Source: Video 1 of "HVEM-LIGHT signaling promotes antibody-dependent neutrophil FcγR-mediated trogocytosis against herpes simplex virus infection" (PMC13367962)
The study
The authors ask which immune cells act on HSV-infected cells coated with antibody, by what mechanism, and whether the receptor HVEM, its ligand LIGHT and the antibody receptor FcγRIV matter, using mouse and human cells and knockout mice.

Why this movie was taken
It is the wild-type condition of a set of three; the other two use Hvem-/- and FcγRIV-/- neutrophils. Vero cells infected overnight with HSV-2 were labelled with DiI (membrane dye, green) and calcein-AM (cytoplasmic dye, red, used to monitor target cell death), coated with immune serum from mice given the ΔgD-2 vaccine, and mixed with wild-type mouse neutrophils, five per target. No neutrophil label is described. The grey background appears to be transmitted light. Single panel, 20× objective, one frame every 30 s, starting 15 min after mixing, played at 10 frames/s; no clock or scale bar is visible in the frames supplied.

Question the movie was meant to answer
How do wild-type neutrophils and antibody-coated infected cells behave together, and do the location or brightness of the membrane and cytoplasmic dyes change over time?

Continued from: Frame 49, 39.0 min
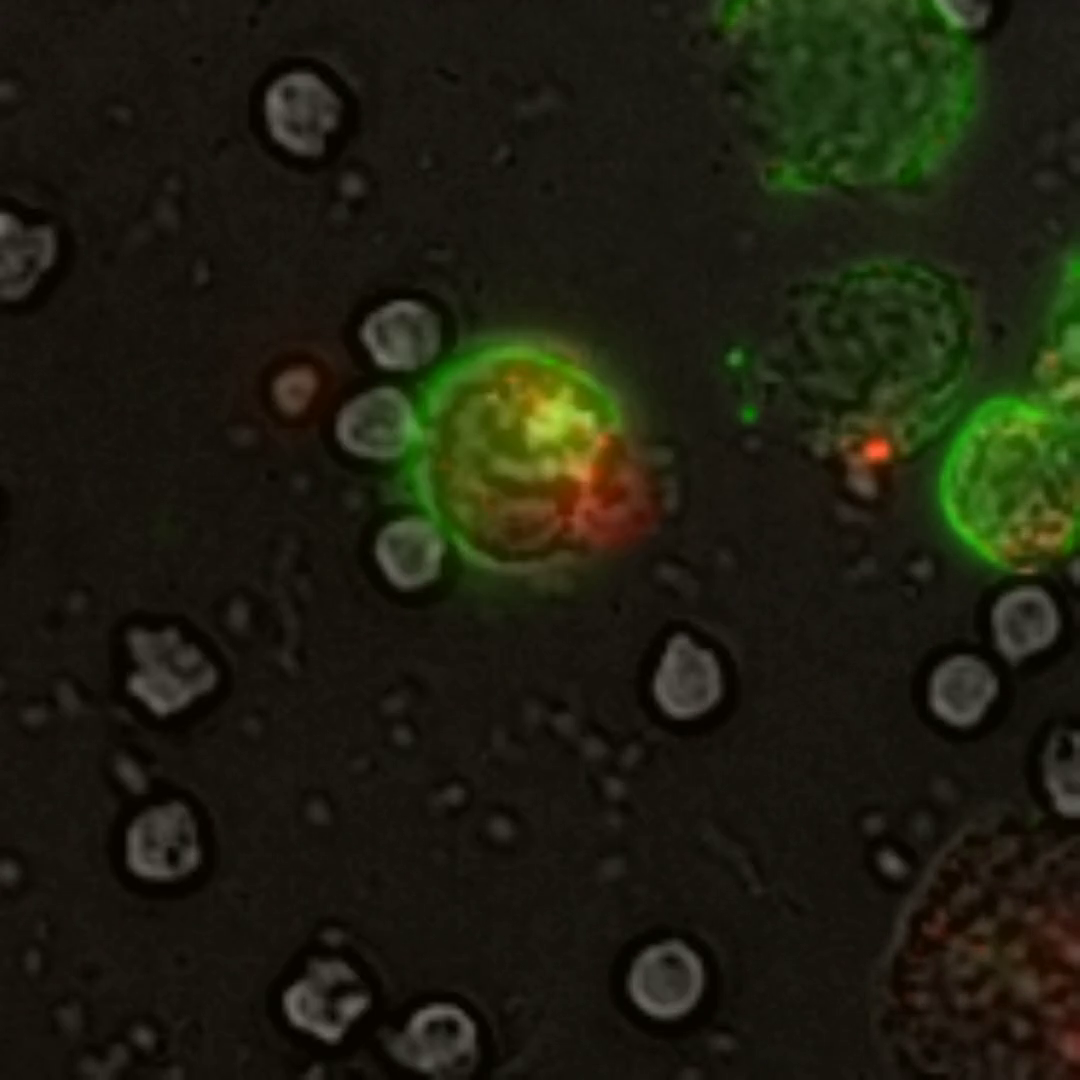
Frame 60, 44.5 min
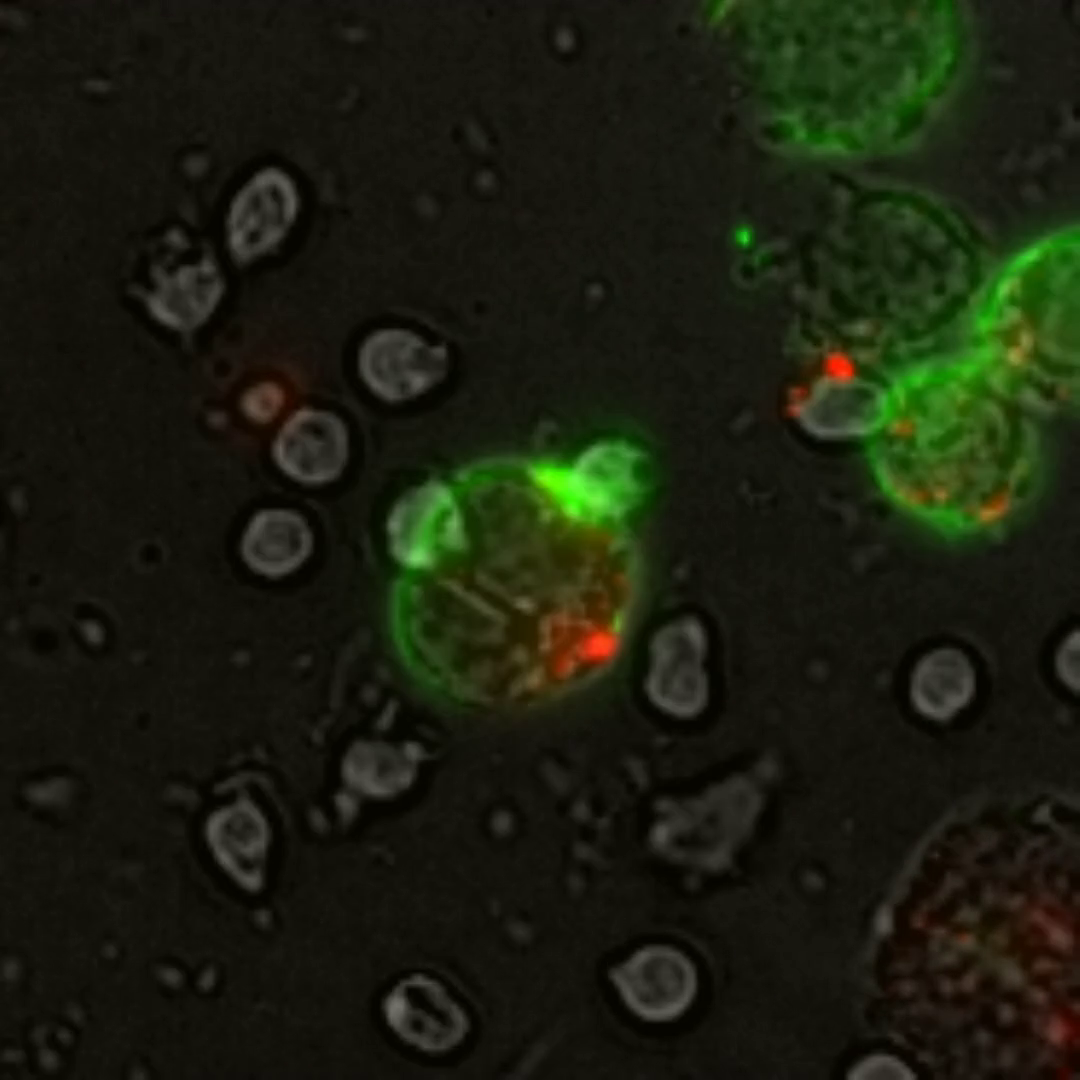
The neutrophil that gripped the target is now coming out of it loaded with DiI, the best evidence so far for trogocytosis. A DiI-rich, neutrophil-sized body emerged by 41 min from the bright patch formed at rupture, so it is probably that neutrophil; by 43.5 min it stretched outward on a bright DiI neck, as if pulling membrane. Bright DiI at this site about doubled at 44 min as the target shifted, so rotation or focus may account for part of the gain. Fcγ receptor gripping would explain the pulling, but is not visible here.

A second neutrophil arrived unlabelled at 42–42.5 min and pressed onto the rim by 43.5 min. Its tint matches the target's rim and glow beside it, so it shows adhesion without demonstrable uptake. Other neutrophils that touched the rim remain dark, so contact alone is insufficient.

The calcein bulge faded by 40.5 min, making leaked cytoplasm or a bleb likelier than a dye-filled neutrophil. DiI transfer is visible only from rupture onward, so its role in killing stays open. By 44.5 min the target has slid past its two nearly stationary neutrophils, its DiI rim dimmer around much of its edge and its remaining calcein condensed. Another neutrophil has engaged the DiI-rich target nearby.

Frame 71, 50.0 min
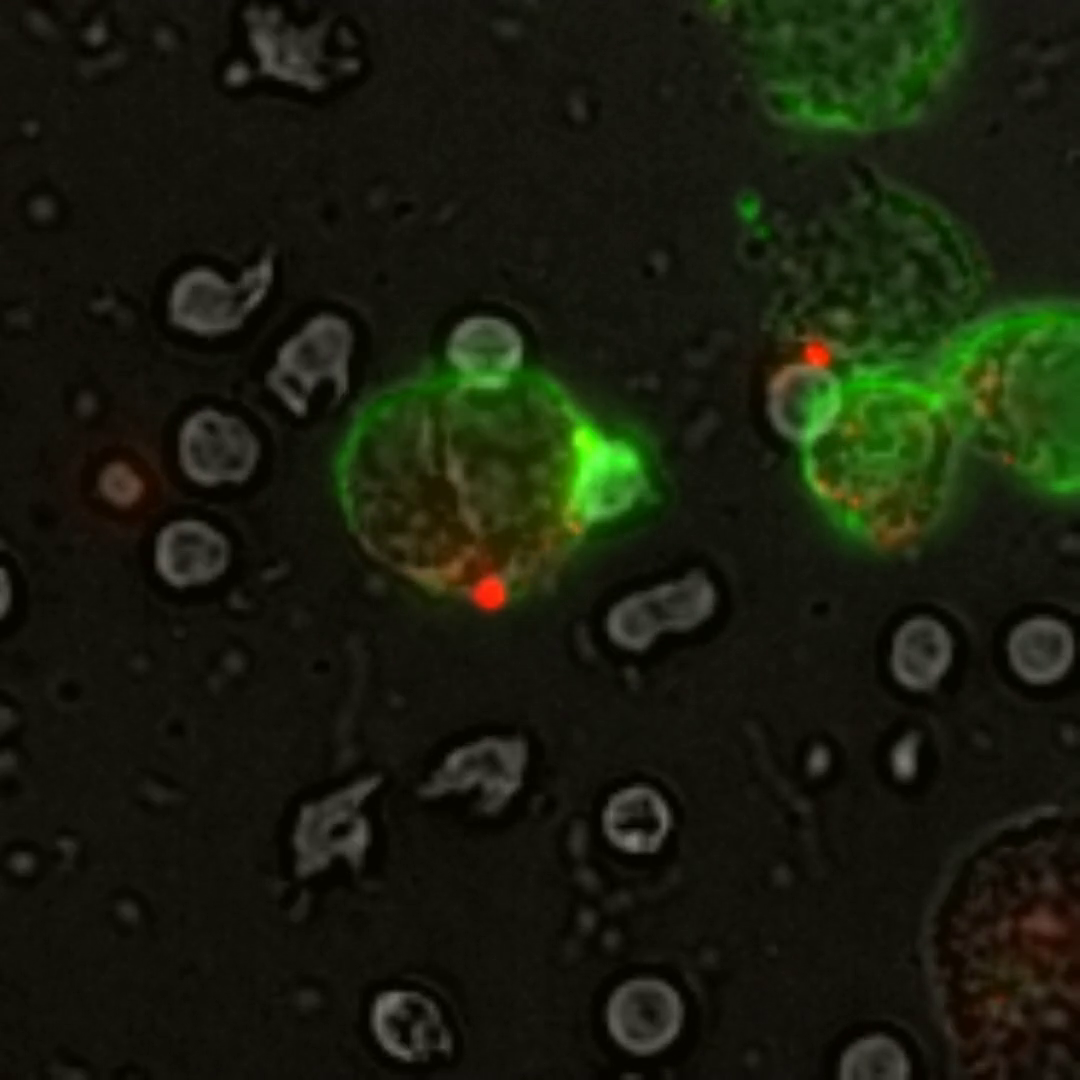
The neutrophil gripping the dead target on its bright neck is holding its DiI membrane and spreading it over its body. By 46.5–47 min the dye fills most of its outline and stays bright through 49 min, although the total bright signal only fluctuates around its 44-min level, so redistribution explains this interval better than steady uptake. Trogocytosis remains the best reading, but because the cell never detaches, stretched target membrane wrapping it could look similar. It extends outward at 45.5 min, sends out a largely undyed protrusion at 48 min and is pointed by 50 min, as if actin-driven crawling were pulling against its attachment.

The second neutrophil sits mostly outside the target at 50 min with only faint DiI, so it grips without much visible uptake.

Adhesion is firm: the target turns about 45°, mostly between 48 and 49 min, carrying both neutrophils and its calcein patch together. The pulling neutrophil may supply the torque. Residual calcein condenses into a bead at the rim. Passing neutrophils remain dark, and the one at the neighbouring target stays in contact with little clear uptake.

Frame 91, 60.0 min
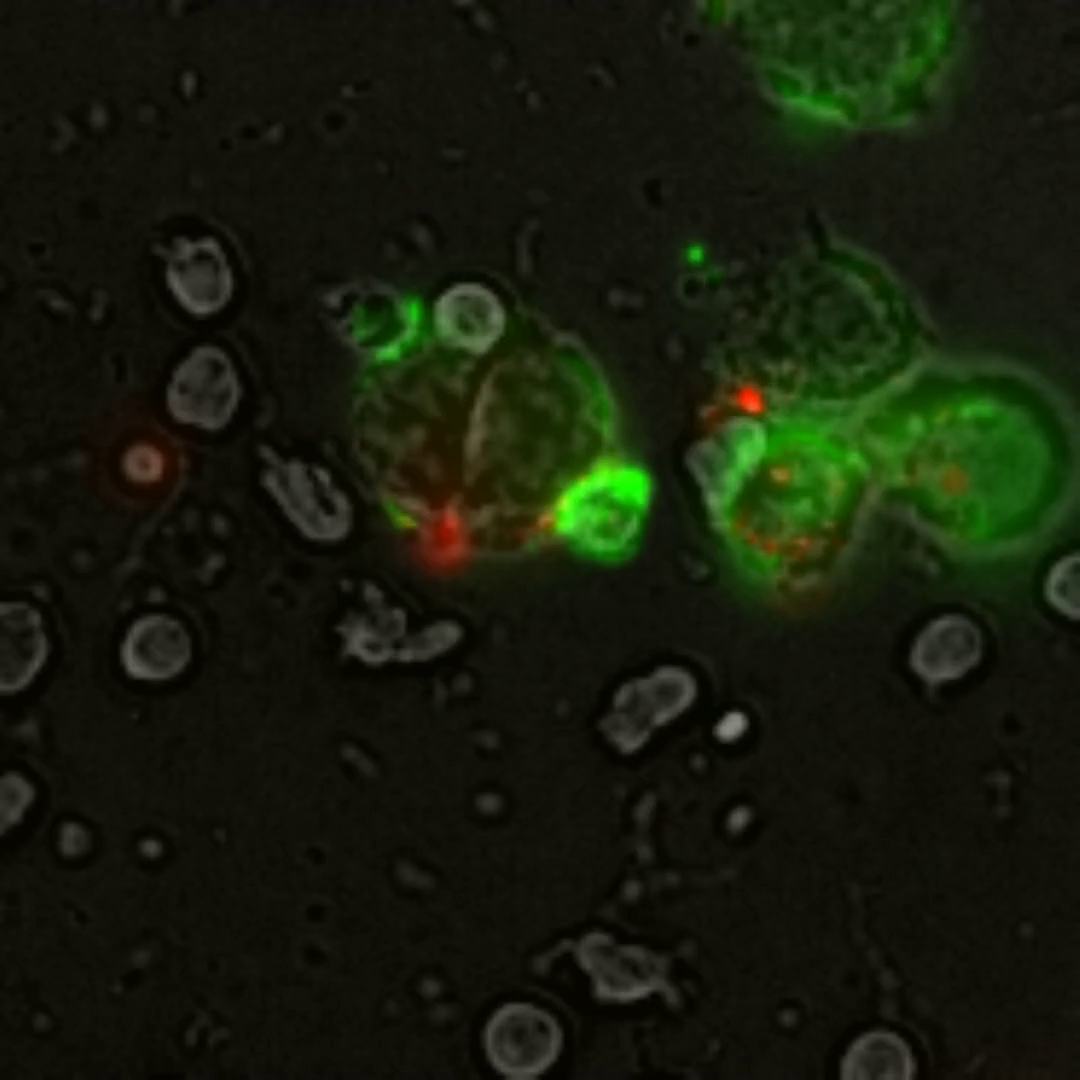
Neutrophils keep pulling at the dead target's membrane, and a further cell has joined. A neutrophil that was undyed at the rim at 53.5 min lay over the target by 55 min, where its DiI cannot be separated from the target's; by 60 min it reaches outward as a ragged process, with bright DiI patches on its attached side. The target's rim there has faded, which fits membrane being drawn toward it, though rotation also moved the rim. The round neutrophil next to it stays nearly undyed, so contact alone does not suffice.

The strongly labelled neutrophil spread along the rim at 53.5 min, then turned with the target. By 60 min it bulges outside, with DiI surrounding darker interior areas. Its bright DiI rose by about a fifth between 50 and 60 min, which strengthens trogocytosis, but wrapping remains possible without detachment.

At the neighbouring target, calcein spots lie within the engaged neutrophil's outline from 53.5 to 56.5 min. Similar fragments already sat beside this cell when it engaged, so overlap is as likely as ingestion. It stretches outward at 58.5 min; by 60 min the target cluster has shifted the same way, probably pulled. The central calcein bead is now diffuse, through dispersal or defocus.

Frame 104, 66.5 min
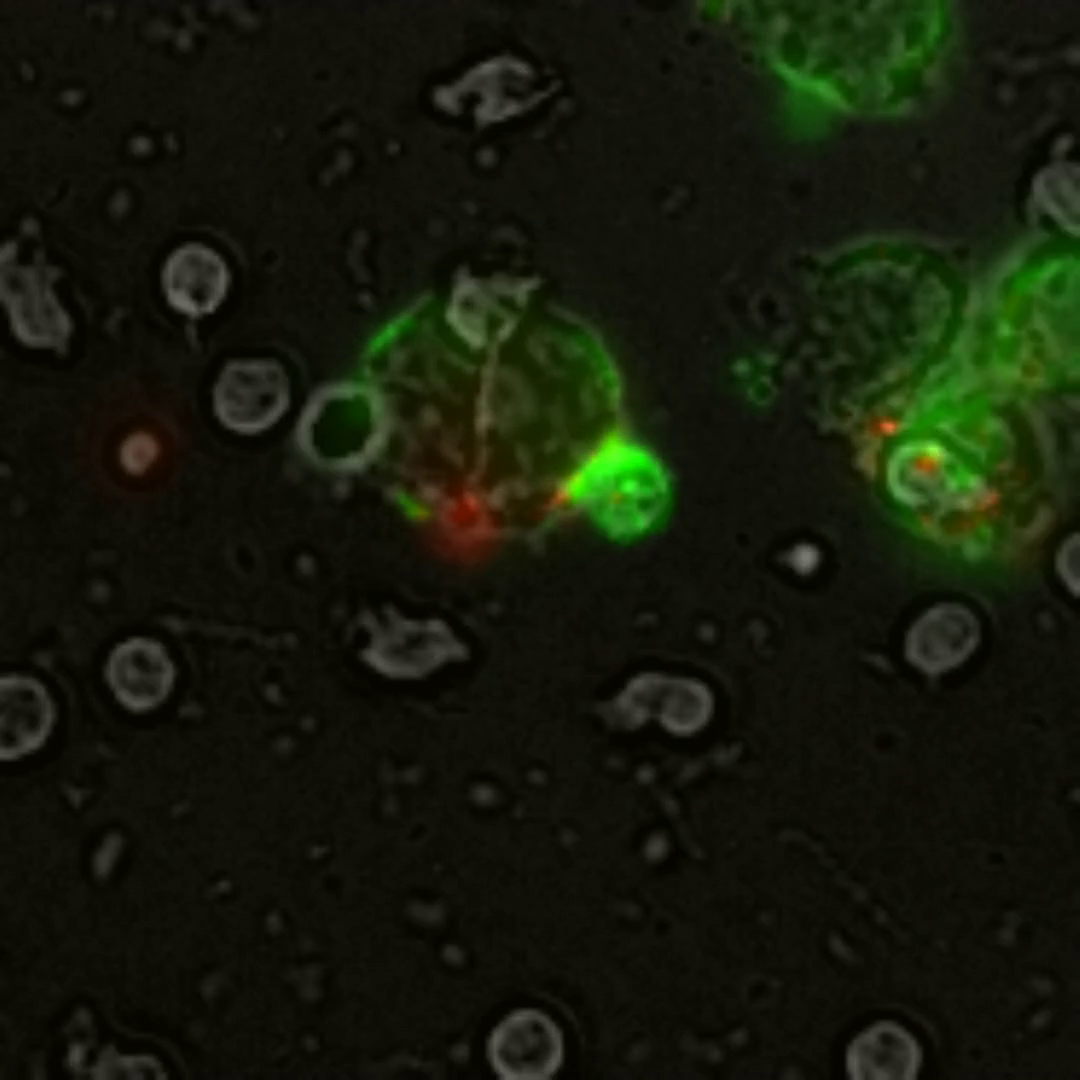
Neutrophils now work over the targets rather than simply hanging on, and the neighbouring target cluster is being hauled about. Its engaged neutrophil climbed from the edge onto the target by 62 min, stretched into a point across it at 65.5 min and was compact again by 66.5 min. In that last minute the cluster pivoted away while the central target stayed put, so local traction is likelier than drift. The calcein spot now seen within this neutrophil was already in the target before it arrived, so overlap, not ingestion, probably explains it.

On the central target, the strongly labelled neutrophil rounds up on its tapered DiI neck and keeps its dye, still the best trogocytosis candidate. The ragged neutrophil slid along the rim and is now round and only faintly tinted, while DiI remains on the target where it had been, so it left most of that membrane behind. The formerly round upper neutrophil has become pointed and ragged, probably through actin remodelling, with little dye. A crawler brushed the lower rim and left undyed.

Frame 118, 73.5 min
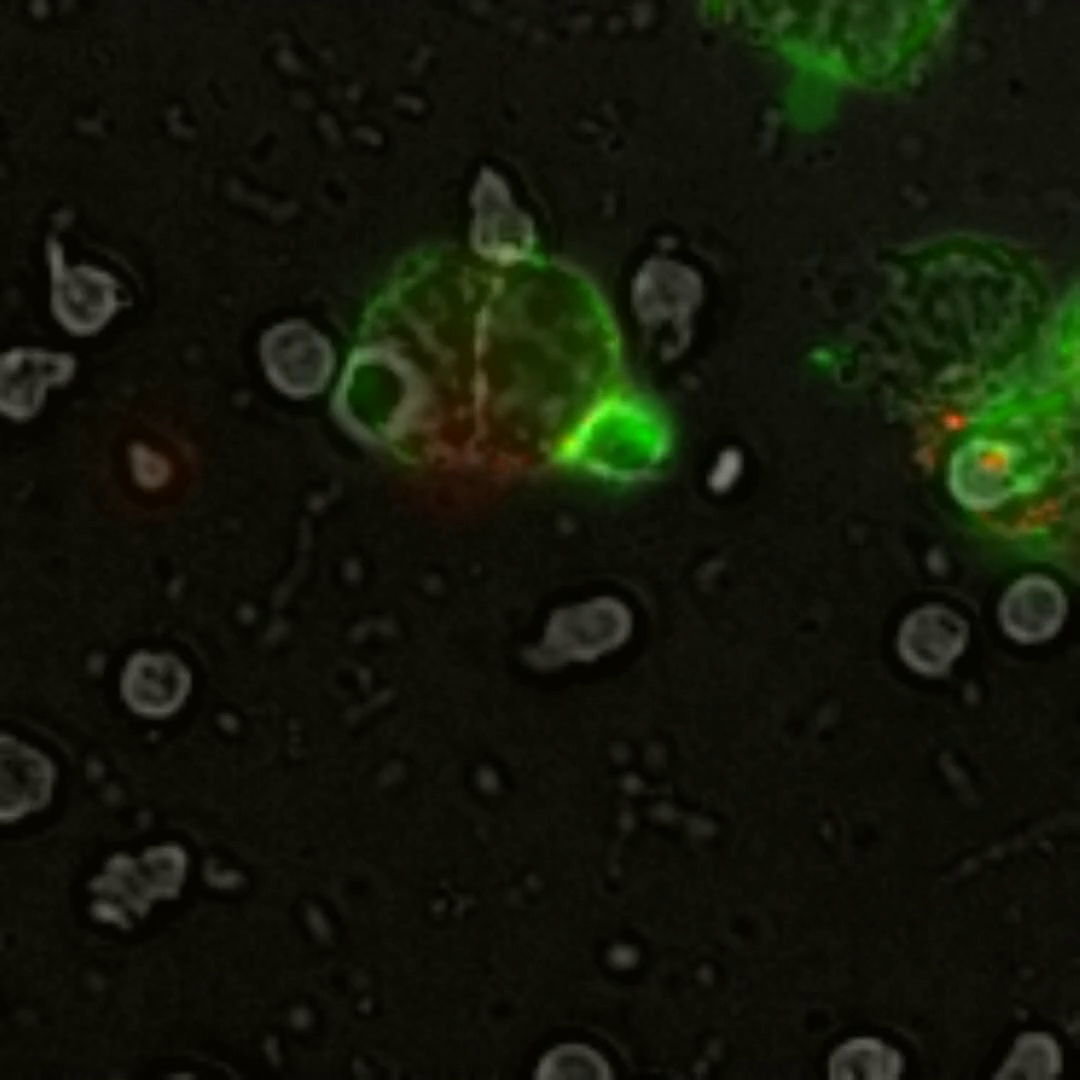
The neutrophils are pulling on the dead target from several sides, and it now yields toward one of them. The upper neutrophil rounded up at 69 min, then stretched outward until, by 72.5 min, most of its body lay beyond the rim, apparently held at a narrow attachment. Meanwhile the target moved about a fifth of its diameter that way while nearby round cells barely shifted, so actomyosin traction through a firm anchor is likely. This cell carries only a trace of DiI at its base, so gripping has not meant substantial uptake.

The strongly labelled neutrophil stayed filled with DiI until about 71 min; by 72.5 min dye outlined a darker interior. Flattening could explain this, but it keeps wrapping or surface-held target membrane as plausible as ingestion. The left neutrophil moved from the rim to within the target's outline, perhaps drawn over it by the target's shift, so overlap again obscures its dye.

The target's residual calcein spread and dimmed from 70 min, through dispersal or defocus. Another undyed neutrophil crawled close to its upper side by 73.5 min.

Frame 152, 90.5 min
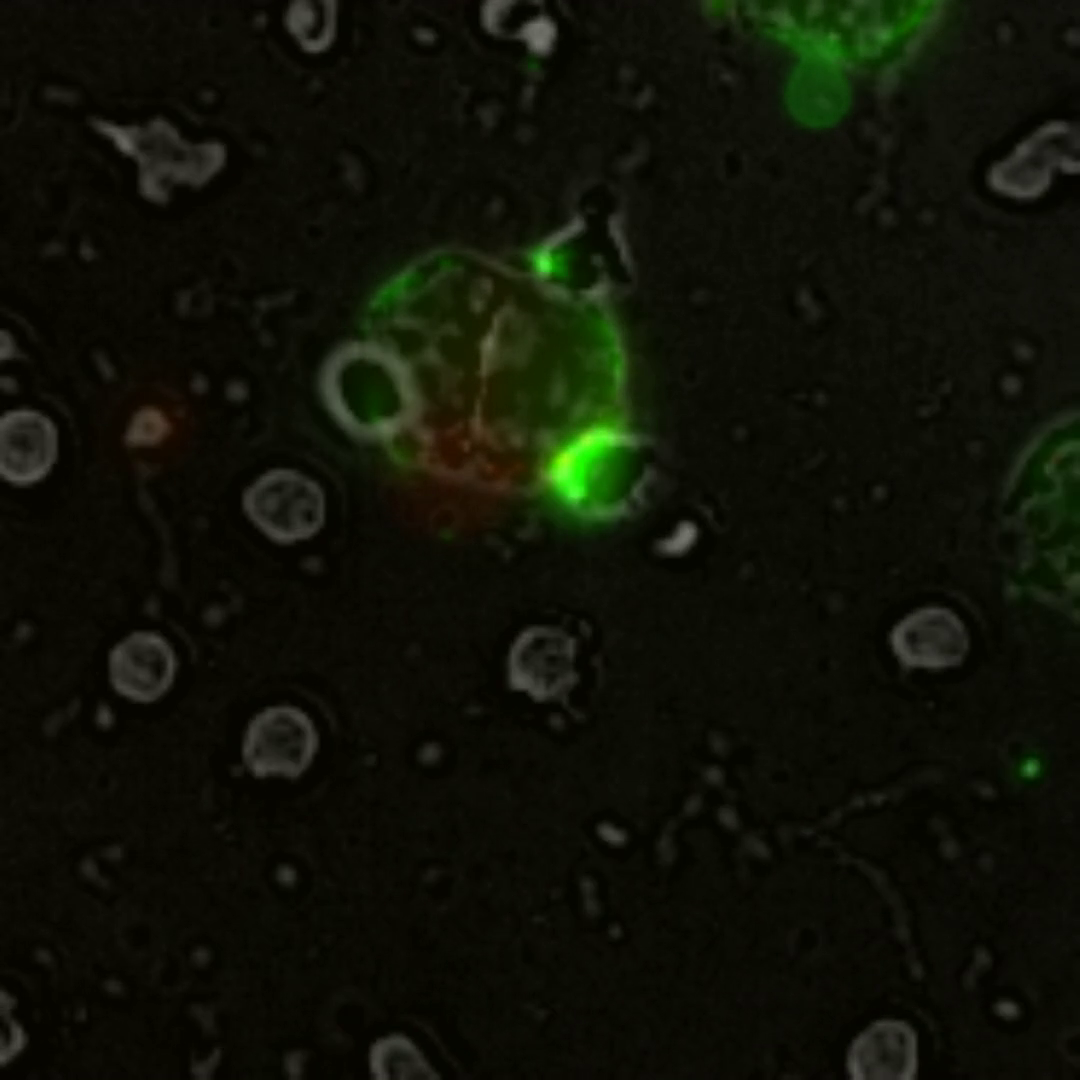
A neutrophil now draws a tether from the dead target and carries a little of its dye, while DiI elsewhere gathers at the contacts. The upper neutrophil, the earlier puller, stands clear of the rim on a thin strand at 75–77.5 min, with faint DiI two to three times the surrounding glow. By 78.5 min it springs back and slides along the rim; it stretches clear again at 81.5 min and recoils by 82 min. This suggests an elastic membrane link to a strong grip, with slight transfer at most. From 84 min it becomes a dark-centred outline with a bright DiI point at its attachment. It has probably spread thin or risen out of focus; damage is an alternative.

In the best trogocytosis candidate, DiI gathers into a wedge against the target by 76.5 min, leaving a weakly dyed, grainy body beyond. By 90.5 min DiI forms a cup around a dark interior with a ragged, largely undyed outer edge. Target membrane held at or over its surface fits better than a dye-filled cell, though partial ingestion remains possible.

The nearby crawler passed along the target and left undyed. The left neutrophil emerges with little clear uptake. The neighbouring cluster leaves view by about 78 min, apart from part of one ragged target that returns at the edge.

